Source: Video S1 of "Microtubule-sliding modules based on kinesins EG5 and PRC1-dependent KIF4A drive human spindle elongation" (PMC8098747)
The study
The authors deplete or inhibit mitotic motors and microtubule crosslinkers, singly and in combination, in dividing human cells, and measure how spindle poles and kinetochores move in anaphase.

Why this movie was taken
It compares four conditions in live RPE-1 cells, stacked top to bottom: control; EG5 inhibition (kinesin-5 motor, blocked with 40 µM STLC, generally added in late metaphase); PRC1 siRNA (crosslinker of antiparallel microtubules, cells generally imaged 48 h after transfection); and PRC1 siRNA plus EG5 inhibition. Cells stably express CENP-A-GFP (kinetochores) and centrin1-GFP (centrioles at the spindle poles), both shown in green; microtubules and DNA are not labelled. White arrowheads appear to mark the centrioles, as in the matching figure. Swept-field confocal, one frame every 15 s; printed clock 0 to 690 s; scale bar 1 µm. Panels may end at different times and go black; the last frame is blank apart from labels.

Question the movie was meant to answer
How do the positions of the spindle poles and kinetochores change over time in each condition, and do the conditions differ?

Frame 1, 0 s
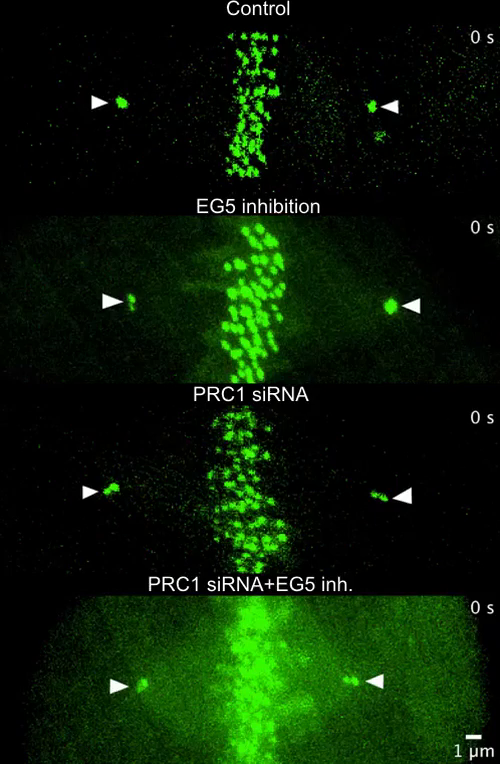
Each of these four RPE-1 cells has a bipolar spindle at metaphase or the very brink of anaphase. CENP-A-GFP kinetochores form a broad plate midway between two poles marked by centrin1-GFP, and the close-up resolves one pole of the EG5-inhibited cell into two centriole dots. No plate has yet split into two sets, so sister chromatids are probably still joined, with opposing pulls from the unlabelled kinetochore fibres holding them near the equator.

Once separase cuts cohesin, kinetochores normally approach their poles (anaphase A) while the poles move apart (anaphase B). In other work, tetrameric EG5 slides antiparallel microtubules apart, and PRC1 crosslinks the midzone overlap and recruits KIF4A there. PRC1 could therefore support sliding or resist it, and cortical dynein could also pull on the poles from outside. Removing PRC1 and EG5 singly and together tests whether they back each other up.

By the scale bar, the poles lie roughly 16–17 µm apart in the first three cells but about 13–14 µm in the doubly treated one. That cell may have shortened under the treatment or simply started smaller, so its later change in length matters more than its absolute length. Its bright haze also blurs individual kinetochores.

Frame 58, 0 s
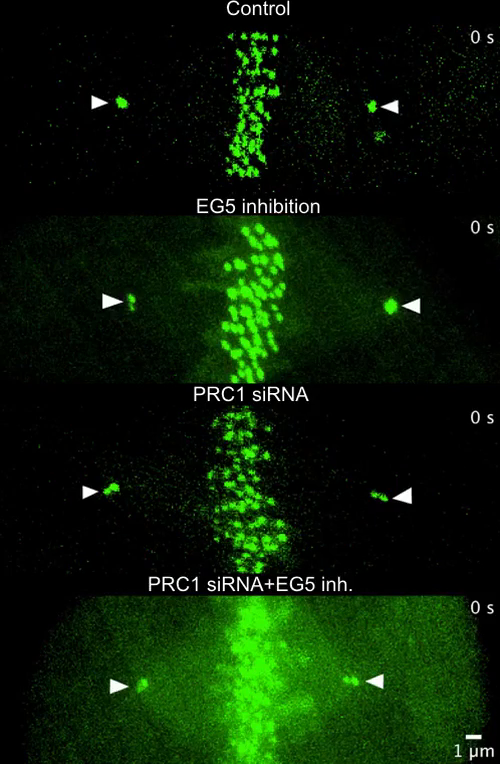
No biological time has passed for these four cells: the clock still reads 0 s, and every kinetochore and centriole keeps its place, so this is the same moment held on screen. The stillness therefore cannot be read as a stable metaphase, or as a failure of the treated spindles to start anaphase. Live kinetochores would normally be expected to jostle at least slightly between 15 s time points.

The pole distances noted earlier remain the baseline. All four spindles, including the doubly treated one, are still bipolar here. Because STLC was generally added in late metaphase, the EG5-inhibited cells had probably already separated their centrosomes using active EG5. In other work, blocking EG5 before that step typically gives monopolar spindles, so the late addition lets the movie test EG5's role in anaphase itself.

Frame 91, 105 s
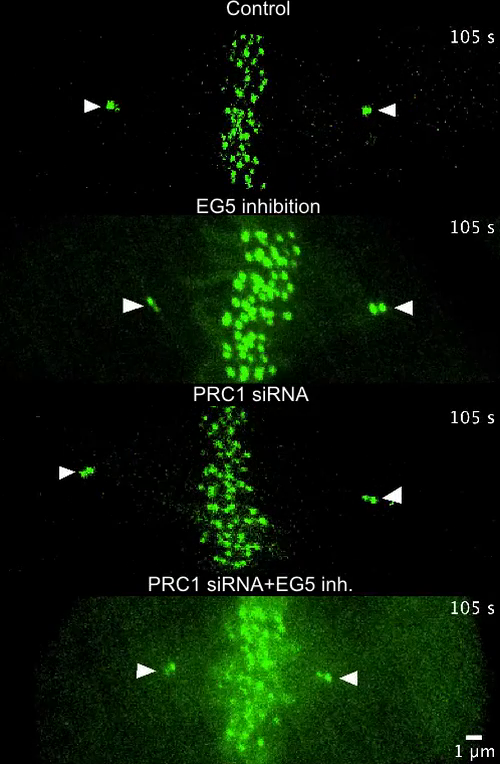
All four cells are still in metaphase, since no kinetochore plate has split, but the spindles without EG5 activity are already shortening. By the scale bar, the EG5-inhibited spindle goes from about 16.2 to 14.1 µm. The doubly treated one goes from about 13 to 9.6 µm, fastest in the first minute. The control stays near 16 µm, and the PRC1-depleted spindle lengthens by roughly 1 µm, from 16.7 to 17.8 µm.

EG5 was probably sliding antiparallel microtubules apart to balance inward pull from stretched sister kinetochores and perhaps minus-end-directed motors. With EG5 blocked, poles drift inward as kinetochore fibres shorten, while the plate stays between them. In other RPE-1 work, STLC added in metaphase collapsed most bipolar spindles (PMC9393730). Both spindles here remain bipolar, so some outward support persists.

The larger loss without PRC1 suggests that crosslinked overlaps help resist collapse, but one cell with a different starting length cannot prove it. Tilt could contribute, although both poles stay in focus.

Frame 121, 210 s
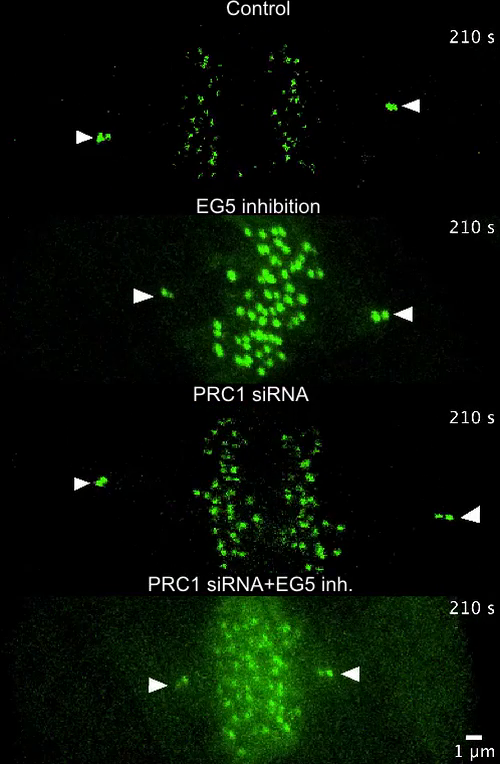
Separase has probably now cut cohesin in the control and PRC1-depleted cells, because each kinetochore plate resolves into two sets. In the control the sets part from about 135–150 s and are about 5 µm apart by 210 s. Its kinetochores close on their poles by about 1 µm (anaphase A) as the spindle lengthens from 16 to about 18 µm (anaphase B), so both movements run together.

In the PRC1-depleted cell the sisters part from about 165–180 s, and the spindle starts growing at the same time, from about 18 to 21.6 µm, while its kinetochores gain almost nothing on their poles. PRC1 is therefore not needed for early elongation here, and at first pole separation does nearly all the work. Crosslinked overlaps may normally restrain sliding, but differences between individual cells could also explain the faster growth.

In the two EG5-inhibited cells, inward drift slows, leaving spindles near 13.4 µm and 9.0 µm. The EG5-inhibited plate tilts, then loosens along the spindle axis over the last 15–30 s, and the doubly treated plate broadens slightly, but no clear gap opens in either. That loosening could be the very start of sister separation or plate tilt, so whether these spindles can elongate remains untested.

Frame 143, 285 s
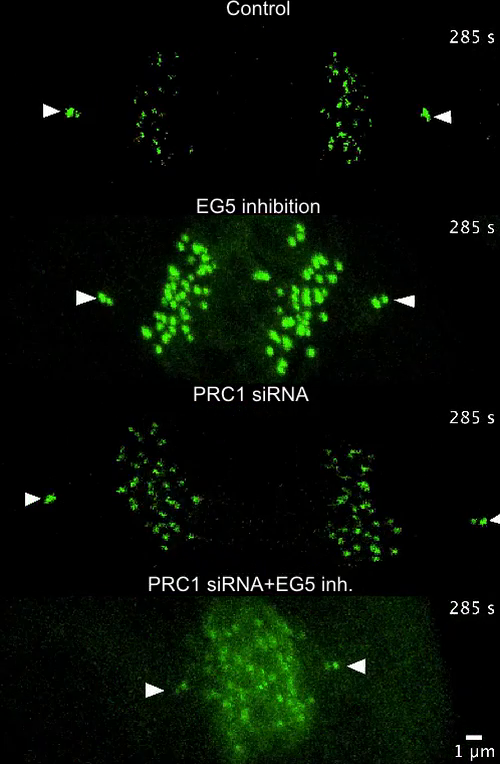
The EG5-inhibited cell has now clearly entered anaphase. Its sister kinetochores part from about 225–240 s and are roughly 7 µm apart by 285 s, while its spindle recovers from 13.4 to about 17 µm, fastest at the end. Blocking EG5 therefore shortened the metaphase spindle without abolishing anaphase B here, as in other RPE-1 cells given STLC in anaphase (PMC9393730). PRC1-dependent midzone sliding, perhaps with KIF4A, or cortical pulling could drive this elongation. One kinetochore signal lags near the equator and is drawn out along the spindle axis, possibly on a merotelically attached chromatid pulled both ways, although its attachments are not visible.

The control spindle reaches about 22 µm and the PRC1-depleted one about 27 µm, with kinetochores gaining about 1–1.3 µm on their poles in each. Pole separation thus contributes more to segregation than anaphase A over this interval.

The doubly treated cell has probably entered anaphase too, but barely moves. From about 240 s its kinetochores sort into two overlapping populations whose centres reach roughly 3.4 µm apart by 285 s, without a clean gap. Its spindle stops shortening and gains only about 0.5 µm, from 9.0 to 9.5 µm. Plate tilt could broaden the mass, but a reversal from shrinking to slight growth fits a weak anaphase.

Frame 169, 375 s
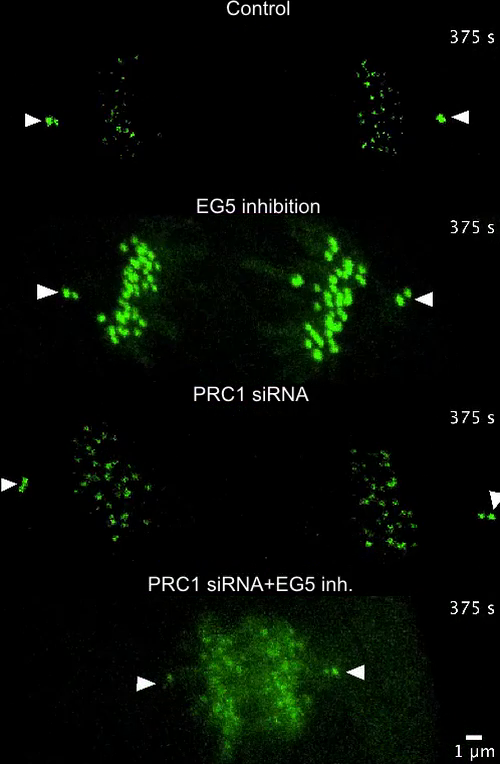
The doubly treated cell now shows a clear gap between its sister kinetochores, from about 315–330 s, completing a slow separation that was already under way at 285 s. The two bands are centred roughly 4 µm apart by 375 s, only about 0.5 µm more than at 285 s. Its poles gain about 0.7 µm, to near 10.2 µm, and the bands stay about 3 µm from them, so this small step owes more to the poles than to anaphase A. Elongation has therefore begun but is very weak. Losing EG5 and PRC1 together probably removes two overlapping ways of sliding midzone microtubules.

The EG5-inhibited spindle lengthens from about 17 to 21 µm, slowing after 345 s, so its elongation does not require EG5 activity. Its lagging kinetochore follows one sister set poleward, so any faulty attachment does not hold it at the equator.

Elongation slows in the control after 345 s, near 24.4 µm, and almost stops in the PRC1-depleted cell, near 29 µm, after kinetochores gained another 1 µm or so on each pole.

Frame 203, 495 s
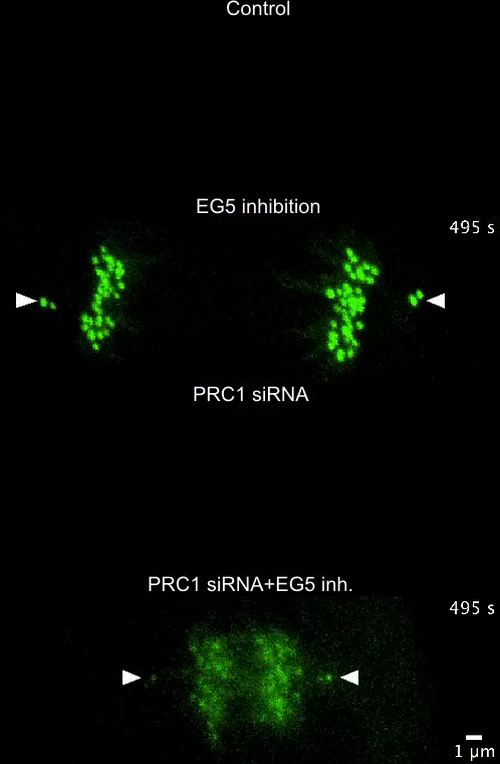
The doubly treated cell elongates only feebly, although its sister kinetochores have parted. Its poles creep from about 10.2 to 10.9 µm and level off from about 465 s. Its sisters began parting near 240 s, about when those of the EG5-inhibited cell did. Since then its spindle has gained about 2 µm, whereas the EG5-inhibited spindle has gained nearly 9 µm. Its two bands are more distinct but still only about 4 µm apart, and they come no closer to the poles, so anaphase A has stopped too. PRC1-organised overlaps and EG5 probably back each other up in pushing the poles apart, and any cortical pulling does not compensate here. General poor health of this hazy cell remains an alternative.

The EG5-inhibited spindle lengthens from about 21 to 23.2 µm, slowing throughout, with its kinetochores mostly carried along by their poles. Its laggard merges with the rear of its set, consistent with a correctable attachment.

Before their recordings end, at 420 and 435 s, the control spindle reaches about 25 µm and the PRC1-depleted one about 30 µm, both growing much more slowly than before.

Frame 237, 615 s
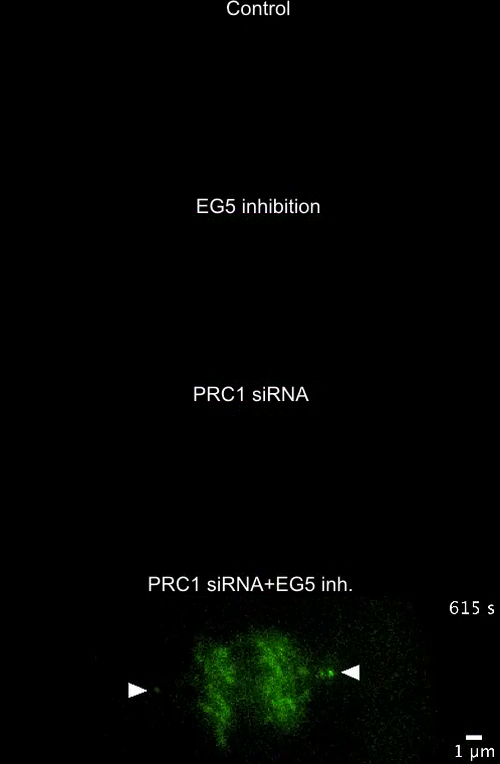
The doubly treated spindle stays stalled in anaphase: its poles remain about 11 µm apart and its kinetochore bands a little under 4 µm apart, with neither distance changing beyond measurement noise. Cohesin cleavage is irreversible, so the sisters have probably separated for good while the spindle lacks enough force to carry them farther.

About 375 s after its sisters began to part, this cell has lengthened by only about 2 µm. The EG5-inhibited cell gained more than 9 µm within 300 s, so a late anaphase onset does not explain the difference. This strengthens the case that EG5 and PRC1-dependent sliding back each other up, though one hazy, possibly unhealthy cell cannot settle it.

The stalled cell's pole-to-pole axis swings by roughly 5°, mostly after 570 s. The poles are therefore still mobile, perhaps through uneven cortical pulling or whole-cell movement, but this does not lengthen the spindle.

The EG5-inhibited spindle gains only about 0.5 µm more, reaching 23.7 µm by 540 s. Its elongation has nearly run out when its recording ends.

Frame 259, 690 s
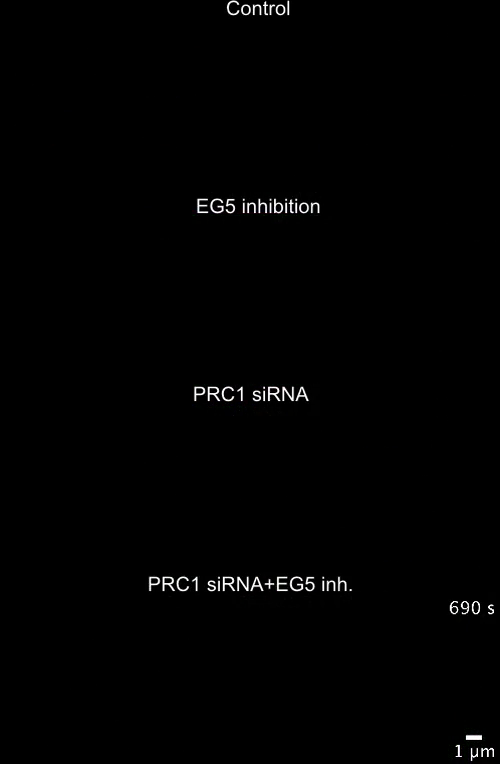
The doubly treated spindle achieves almost no anaphase B within its recording. Its poles appear to close slightly after 615 s, from roughly 10.9 to 10.4 µm by 675 s, and the kinetochore bands close too, to about 3.5 µm. Because the pole distance, the band gap and both kinetochore-to-pole distances shrink by similar small fractions, tilt of the spindle out of the plane is as likely as a residual inward force. The fading of one pole fits that tilt but could be bleaching. Either way, no late elongation appears. The cell is not shown after 675 s, so its later fate is unknown.

Across the four cells, removing either EG5 activity or PRC1 still permits lengthening of about 10–13 µm, whereas removing both leaves about 2 µm, spread over several minutes. This fits EG5 and PRC1-dependent sliding acting as overlapping drives, with any cortical pulling insufficient alone. Kinetochores gained only slightly on the poles before stalling, so anaphase A was small as well. Microtubules are unlabelled and each condition is one cell, so the midzone mechanism remains inferred.

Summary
In anaphase, kinetochores approach their poles (anaphase A) while the poles move apart (anaphase B). At 0 s all four cells had bipolar spindles with unsplit plates. By 105 s both EG5-inhibited spindles had shortened (about 16.2 to 14.1 µm, and 13 to 9.6 µm with PRC1 depleted), while the others had not.

Sisters separated from about 135–150 s in the control, 165–180 s after PRC1 depletion and 225–240 s with EG5 blocked. In the doubly treated cell they parted slowly from about 240 s, with a clear gap only by 315–330 s. Recordings start at arbitrary stages, so these times cannot rank delays. The control spindle reached about 25 µm, the PRC1-depleted one 30 µm and the EG5-inhibited one 23.7 µm, each then slowing. The doubly treated spindle crept from about 9 µm to a peak near 11 µm by 465–585 s, then measured 10.4 µm at 675 s, perhaps through tilt. EG5 and PRC1-dependent crosslinking probably act as overlapping supports for midzone sliding.

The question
Partly answered. The movie clearly shows how these four cells differ, but one cell per condition cannot establish a treatment effect. From the shortest pre-split length, poles separated by about 9.5 µm (control), 10.5 µm (EG5 inhibition), 13 µm (PRC1 siRNA) and 2 µm (both). Kinetochores approached the poles by about 3 µm in the control, 2–3 µm after PRC1 depletion and 1.5–2 µm with EG5 blocked, but by only a few tenths of a micrometre after double treatment, where sister bands stayed about 4 µm apart or less.

Frames at 0 and 105 s show early shortening, 285 s shows elongation in three cells, and 495 s shows the doubly treated cell separated but short. The blank 690 s frame adds nothing. Microtubule sliding was not seen, and cell health remains a confounder. It is less likely to explain the block because, in a companion movie from the study, a PRC1-knockout cell with EG5 blocked also failed to resolve two chromatin masses, while a PRC1-knockout cell without the inhibitor segregated.

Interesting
1. EG5-inhibited spindles shortened before sisters separated, more in proportion when PRC1 was also depleted. EG5 may prop metaphase spindles open against inward forces; in other RPE-1 cells, STLC collapsed most metaphase spindles but did not significantly slow anaphase elongation (PMC9393730). Shortening is fairly certain; the PRC1 contribution is not. Test: add STLC to metaphase-arrested cells with or without PRC1, measuring length in three dimensions.

2. Kinetochores in the doubly treated cell end roughly 3–4 µm from the poles, close to the EG5-inhibited cell's 3.5–4.5 µm at 495 s. Its early shortening had already brought them near, so anaphase A may have had little distance left to cover rather than failing. Moderate confidence, given the blurred bands. Test: track individual kinetochores and kinetochore fibres across many cells.

3. A kinetochore lagged near the equator in the EG5-inhibited cell, stretched along the spindle axis (285 s), then joined its set. It may have been merotelic, perhaps favoured by spindle shortening. The lag is clear, but its cause and any link to STLC are speculative. Test: count laggards against controls and image their attachments by super-resolution microscopy.

